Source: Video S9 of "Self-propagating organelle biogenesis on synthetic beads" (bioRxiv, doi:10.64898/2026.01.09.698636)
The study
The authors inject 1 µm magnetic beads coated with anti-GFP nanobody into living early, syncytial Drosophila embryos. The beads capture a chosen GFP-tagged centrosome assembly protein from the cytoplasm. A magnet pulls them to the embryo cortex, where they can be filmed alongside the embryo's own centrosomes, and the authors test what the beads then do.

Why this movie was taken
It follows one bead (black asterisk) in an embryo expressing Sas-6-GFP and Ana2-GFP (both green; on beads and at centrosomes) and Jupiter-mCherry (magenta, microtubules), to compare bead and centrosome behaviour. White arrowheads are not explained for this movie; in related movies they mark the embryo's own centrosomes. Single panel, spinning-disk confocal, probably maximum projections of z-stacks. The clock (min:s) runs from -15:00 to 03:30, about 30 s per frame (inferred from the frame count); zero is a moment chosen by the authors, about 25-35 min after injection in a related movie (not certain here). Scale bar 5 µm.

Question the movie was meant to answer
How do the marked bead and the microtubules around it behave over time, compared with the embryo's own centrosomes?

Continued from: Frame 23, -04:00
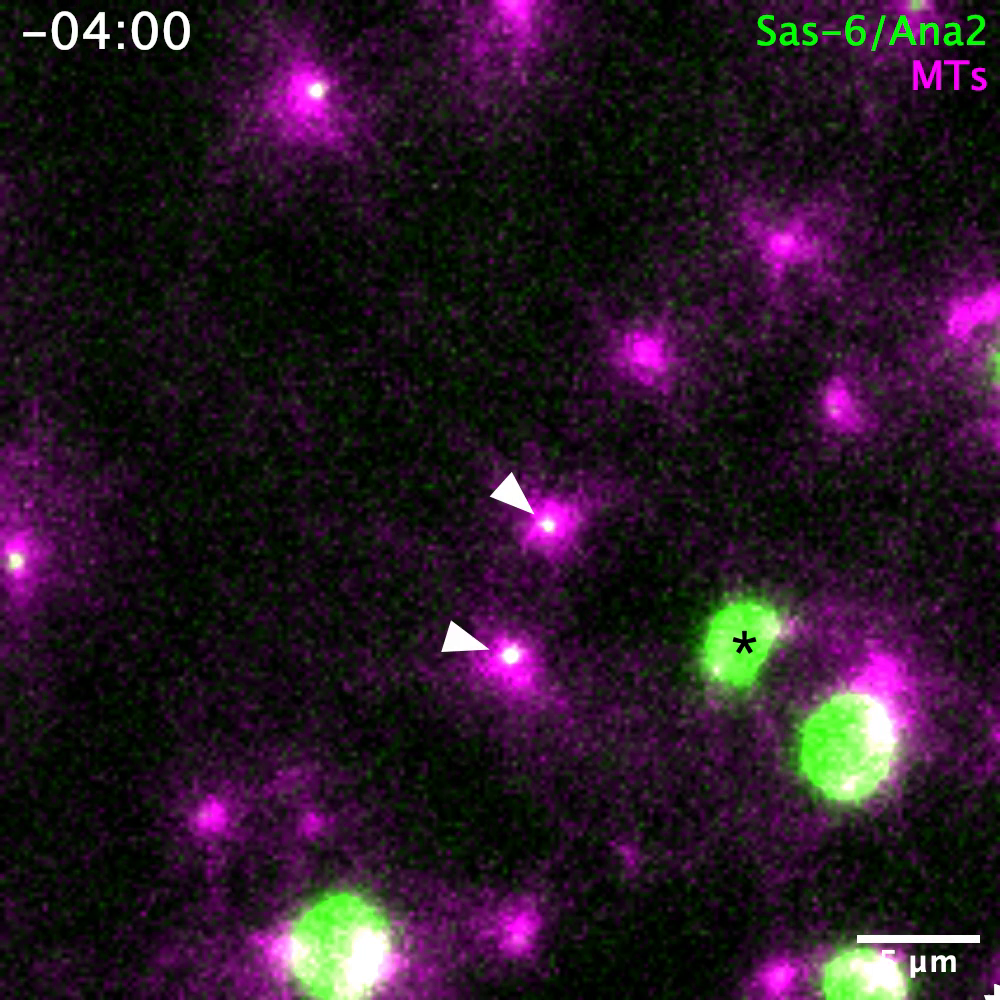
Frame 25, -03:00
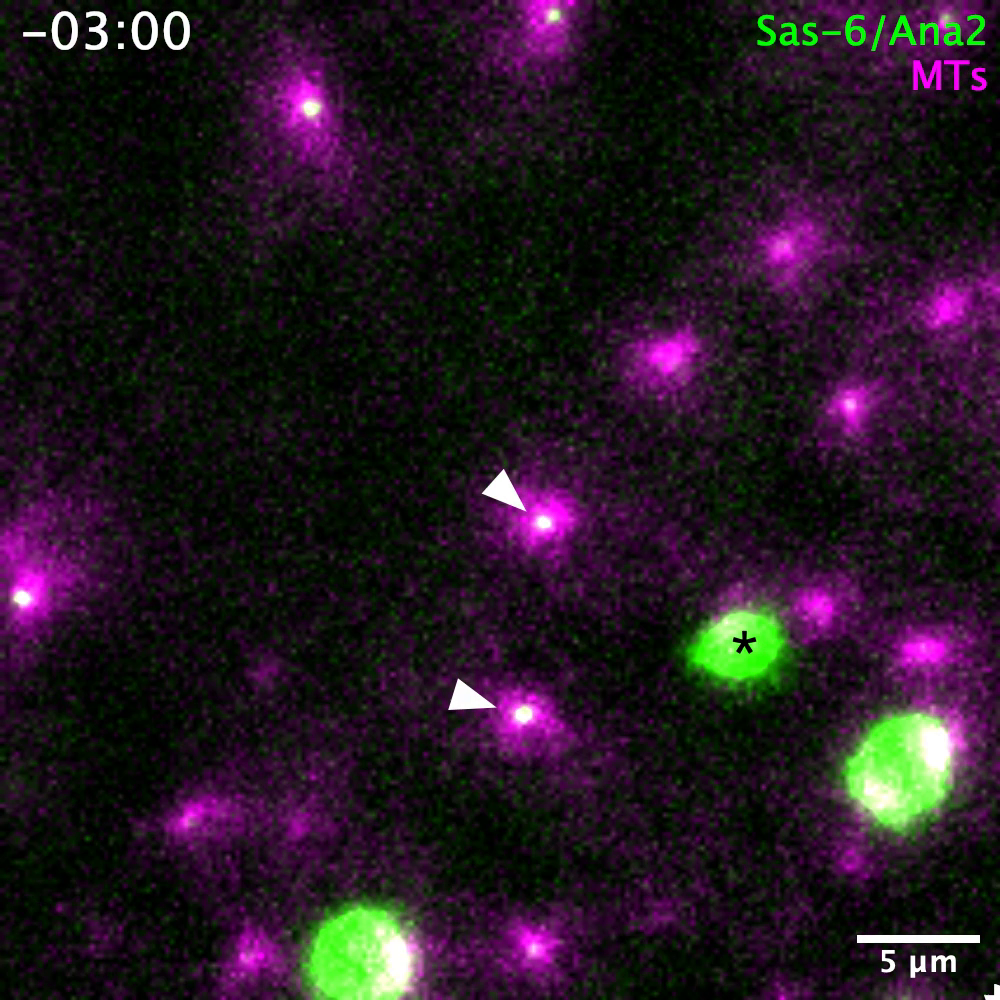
The beads are releasing microtubule organisers, while the endogenous centrosomes keep theirs. At -04:00 the marked bead's partner carries a Jupiter cap. Part of it pinches away by -03:30 and becomes a compact focus about 2 µm from the partner's edge by -03:00, while bright signal remains on the partner itself. A focus also appears about 1 µm from the marked bead, where faint Jupiter extended from its edge, so this bead has probably shed material too, though the focus could have drifted in. The round body near the centrosome pair loses a cap on its outer side in the same way.

The released foci stay compact, so they probably contain anchored nucleating material. Several older foci now hold distinct Sas-6/Ana2 dots, brighter than at -04:00 though dimmer than the centrosomes'; the partner's new focus has only a trace and the marked bead's none yet. This favours small centriole-like structures that leave with little Sas-6/Ana2 and gain more afterwards.

The centrosome pair separates from about 5.5 to 8 µm, each retaining a dot-centred aster. The marked bead and partner part from about 6 to 8 µm, so shared forces remain likely.

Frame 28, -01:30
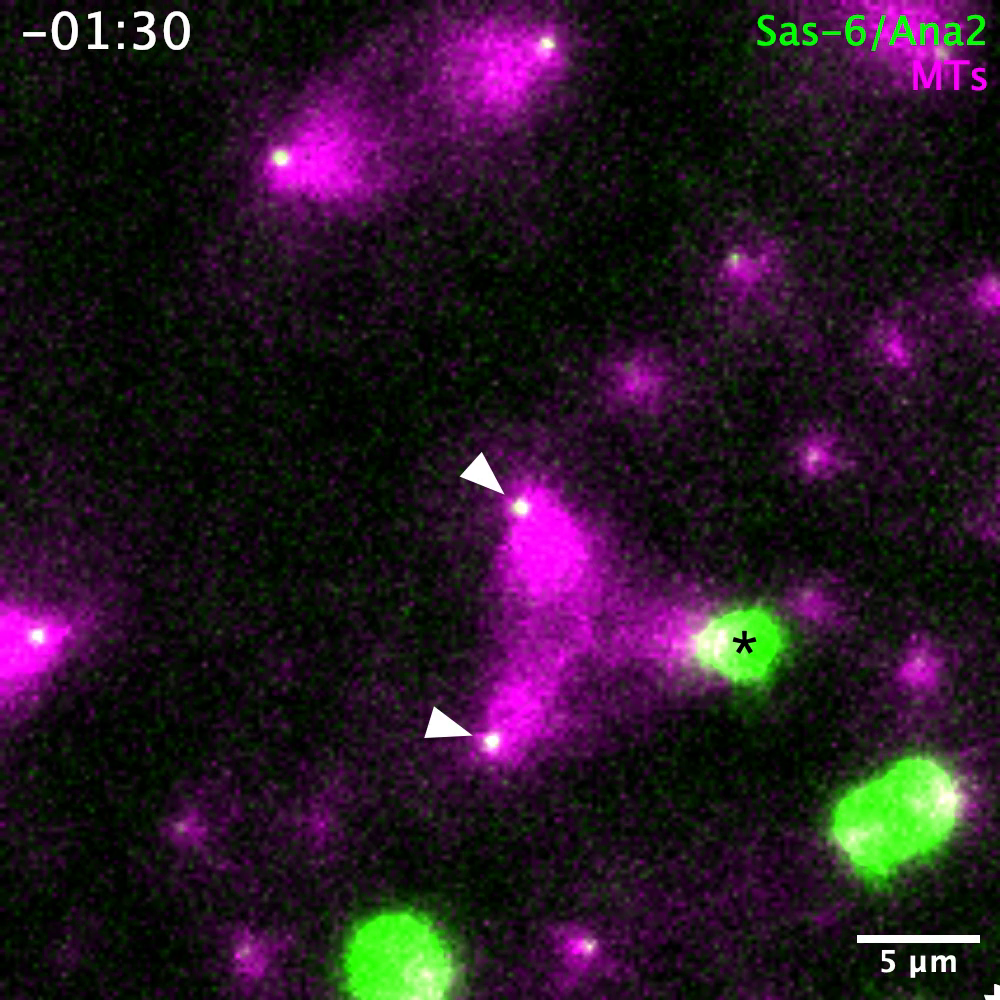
The embryo is entering mitosis, and the marked bead is joining the centrosomes' spindle as a probable third pole. At -02:30 the pair still carries compact asters. By -02:00 Jupiter surges on their facing sides, and by -01:30 the two clouds join while the centrosomes reach about 9.5 µm apart. Another pair nearby does the same, so the trigger is shared. Nuclear envelope breakdown probably exposes chromatin-derived assembly signals such as Ran-GTP, though neither envelope nor chromosomes are labelled.

The bead builds its own microtubule focus before it is connected. Jupiter gathers at its edge by -02:30, opposite the focus it just released, and by -02:00 forms a bright patch on the side facing the pair, with little signal between them. A Jupiter bridge links them only by -01:30. Bead-side nucleation therefore probably contributes, with spindle microtubules captured as well. The more distant bead bodies form no such bridge, suggesting that position matters; the partner now resolves into two joined lobes.

Detached foci mostly dim, as centrosomal microtubules do at nuclear envelope breakdown (PMC10898259); competition for tubulin could add to it. Their Sas-6/Ana2 dots persist as Jupiter falls, and the focus beside the marked bead gains one at -02:30, further favouring centriole-like structures over shed scaffold.

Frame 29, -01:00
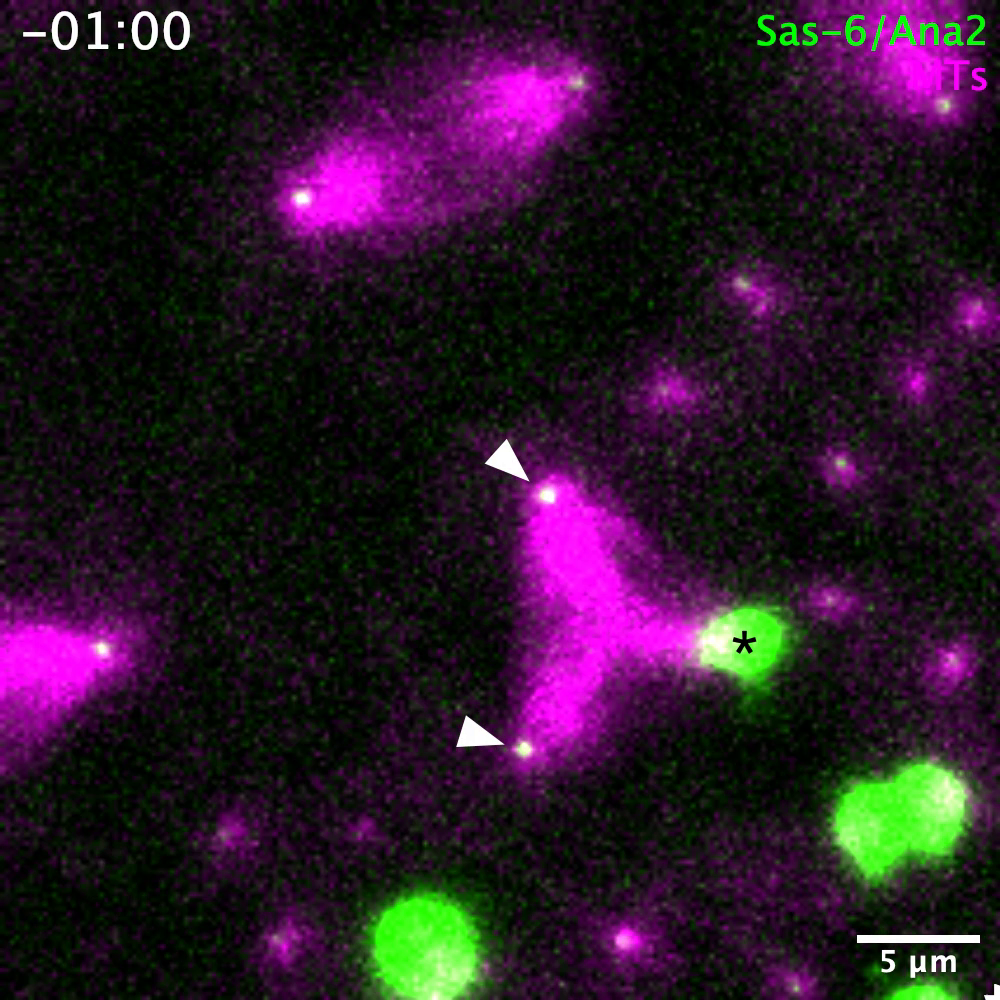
The marked bead now acts as a third spindle pole. Its faint Jupiter bridge has thickened within 30 s into a dense arm that narrows onto the bead's microtubule-capped side and meets the two centrosome arms in a three-way junction. A weaker Jupiter strand also runs along the outer side from one centrosome toward the bead, leaving a dim pocket between, perhaps where chromosomes lie. Crosslinking and minus-end-focusing motors probably bundle bead-derived and spindle microtubules, though the share captured from the spindle cannot be told.

The centrosomes move from about 9.5 to 10.5 µm apart, while the bead shifts roughly 1 µm toward them, making the poles nearly equidistant. Pulling through the new arm is possible. But the bead moves this way relative to most detached foci too, and its unbridged partner moves with it, so local flow could also explain the approach.

The neighbouring nucleus builds a bipolar spindle with a dimmer middle, so the third pole is local to the bead. Detached foci, several with clearer Sas-6/Ana2 centres, stay small and isolated.

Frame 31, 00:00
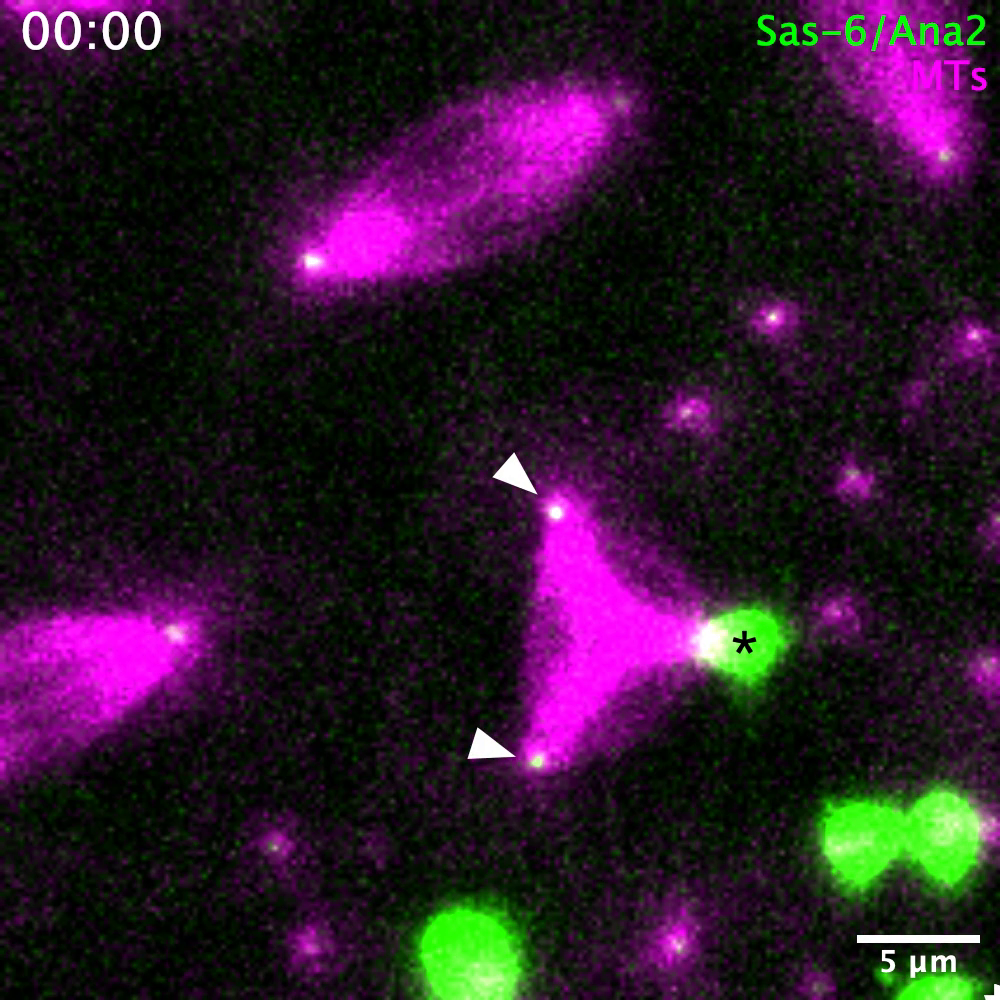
The three poles now share one tripolar spindle, in which the bead side draws microtubules to a focus much as the two centrosomes do. The three-way junction begins filling in by -00:30 and becomes a dense triangle at 00:00, with fainter Jupiter strands linking the bead to both centrosomes. The bead-side signal tightens into a small, bright cap next to the spindle, while the rest of the bead stays nearly microtubule-free. Dynein and kinesin-14 focusing minus ends there would explain this, although bead-derived and captured microtubules still cannot be told apart.

The poles hold their spacing, with the centrosomes about 10 µm apart, so pulling and sliding forces may be nearly balanced. The neighbouring bipolar spindle fills its middle and lengthens from about 12 to 14 µm. Shared mitotic progression is likely, but chromosome alignment is unseen.

The partner's joined lobes part further, from about 2.3 to 3.4 µm, without a spindle between them. One detached focus now has a sharp Sas-6/Ana2 centre, further favouring centriole-like structures over scaffold debris alone.

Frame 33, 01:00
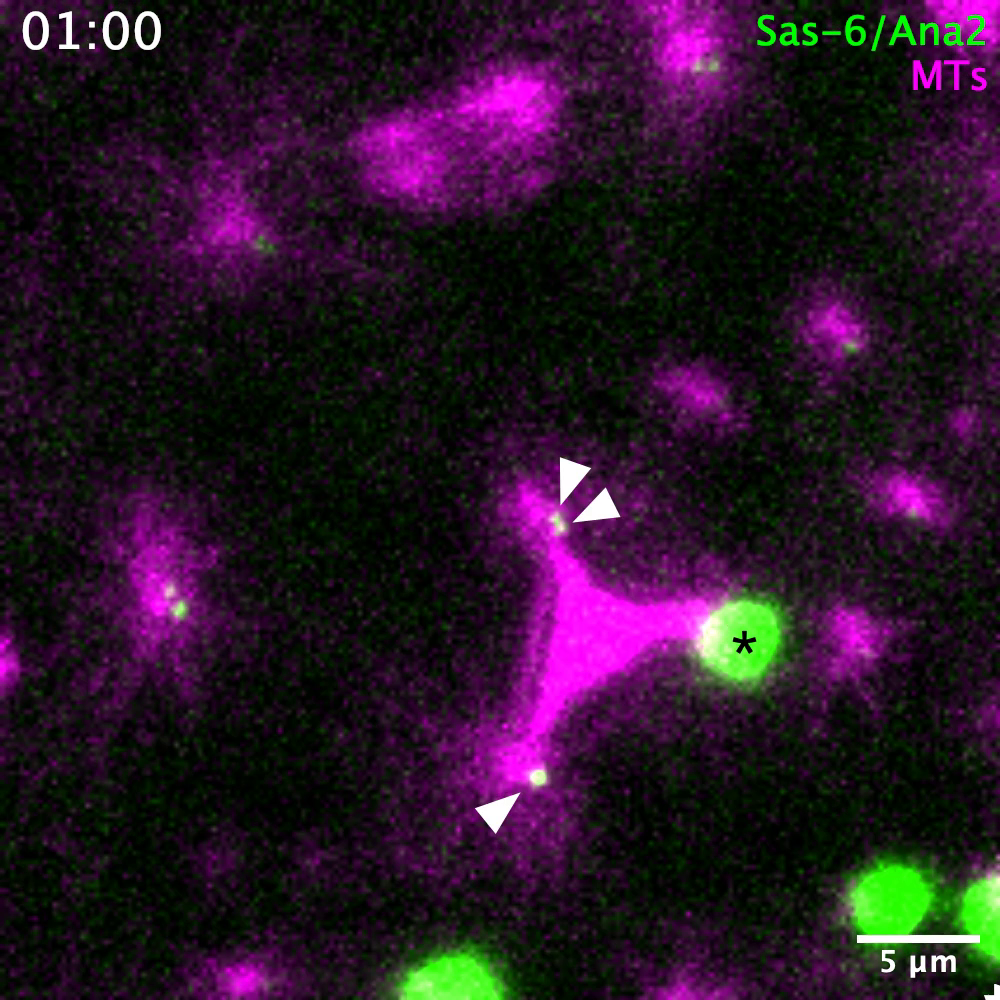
The embryo is leaving mitosis, but the tripolar spindle does not elongate with its neighbours. The nearby bipolar spindle lengthens from about 14 to 16.5 µm by 00:30, then to about 19 µm, leaving a central microtubule body separated by dim gaps from the polar asters. This fits anaphase B followed by telophase, when chromosomes would occupy those gaps. In the tripolar spindle, the two centrosomes stay about 10 µm apart and the bead stays about 9 to 10 µm from each. Its microtubules thin into three arms around a dense core, perhaps because a third attachment opposes ordinary pole separation.

The centrosomes nonetheless keep cell-cycle time. One resolves into two adjacent Sas-6/Ana2 dots, as do other spindle poles, probably through centriole disengagement, while Jupiter spreads around them. Detached foci brighten, then broaden too.

The bead stays attached but does not visibly divide, and its bright cap thins to a weaker rim. The partner's lobes draw farther apart in the last 30 s, leaving a dimmer gap with no spindle in it, still more consistent with joined beads parting than duplication.

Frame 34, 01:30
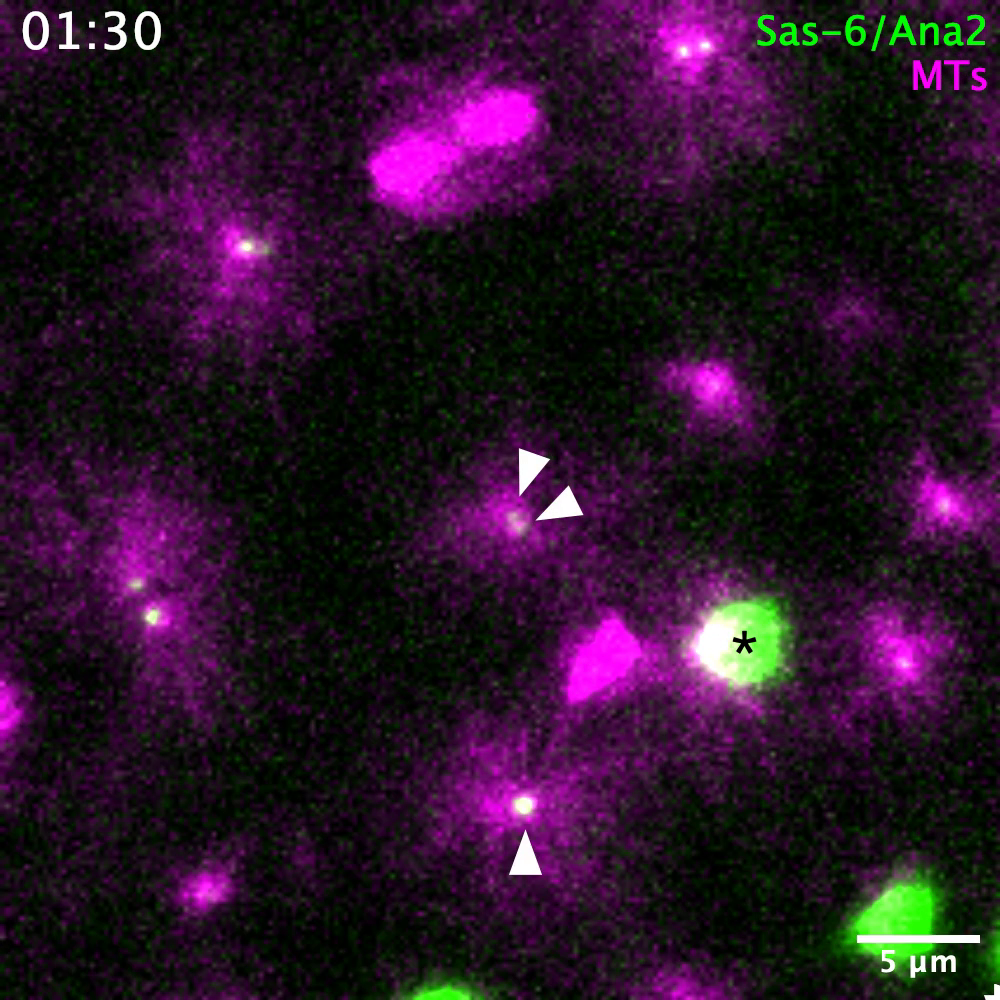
The tripolar spindle is breaking down from its three poles inward, so the bead-side pole leaves mitosis with the centrosomes. All three Jupiter arms thin or vanish within 30 s, leaving a dense triangular core about 3 µm across, while the neighbouring bipolar spindle condenses its middle into two bright lobes. The core is probably the equivalent midzone, where antiparallel microtubules bundled by PRC1-type crosslinkers outlast the rest. Whether chromosomes split three ways is unseen.

The poles now spread slightly: the centrosomes go from about 10.4 to 11.6 µm apart, and each moves over 1 µm from the bead. My earlier suggestion that a third attachment blocks pole separation therefore needs softening to delay or restraint.

Each centrosome is left with a broad, weak aster, and a nearby centrosome's two Sas-6/Ana2 dots part from about 0.8 to 1.5 µm. The bead rebuilds a strong one-sided cap with a surrounding haze, so its organising activity outlasts the spindle, but it stays single.

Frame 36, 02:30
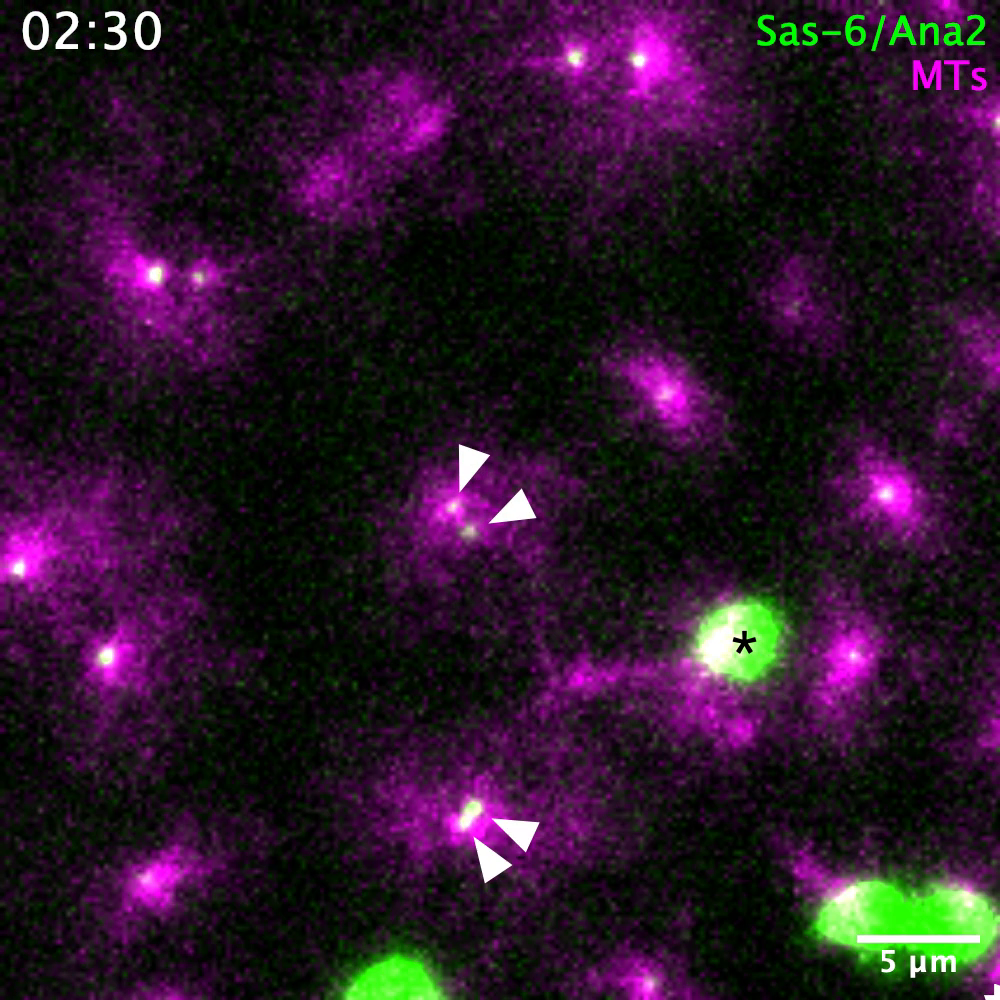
The embryo is passing into interphase. Its centrosomes are splitting in two, while the bead loses its spindle connection and stays single. The tripolar core shrinks by 02:00, and by 02:30 only a thin Jupiter strand remains, pointing toward the bead. The neighbouring midzone fades to haze over the same time, as expected when midzone crosslinks are dismantled.

Sas-6/Ana2 dots part at each visible spindle pole: the most advanced pair goes from 1.5 to about 5 µm, another from 0.9 to 2.6 µm. The upper tripolar centrosome reaches about 1.2 µm, and the lower one only elongates at 02:30, so tripolar poles lag. Motors and pushing between the new asters probably drive this.

The bead's cap weakens, and a plume with a small focus extends from its side, perhaps another release. The bead also shifts about 2 µm relative to its whole surroundings, away from both centrosomes and toward the detached foci on its far side, as if freed from the spindle, though flow could carry it. Detached foci stay undivided, and their Sas-6/Ana2 dots brighten. The partner's lobes touch again, which favours loosely adherent beads.

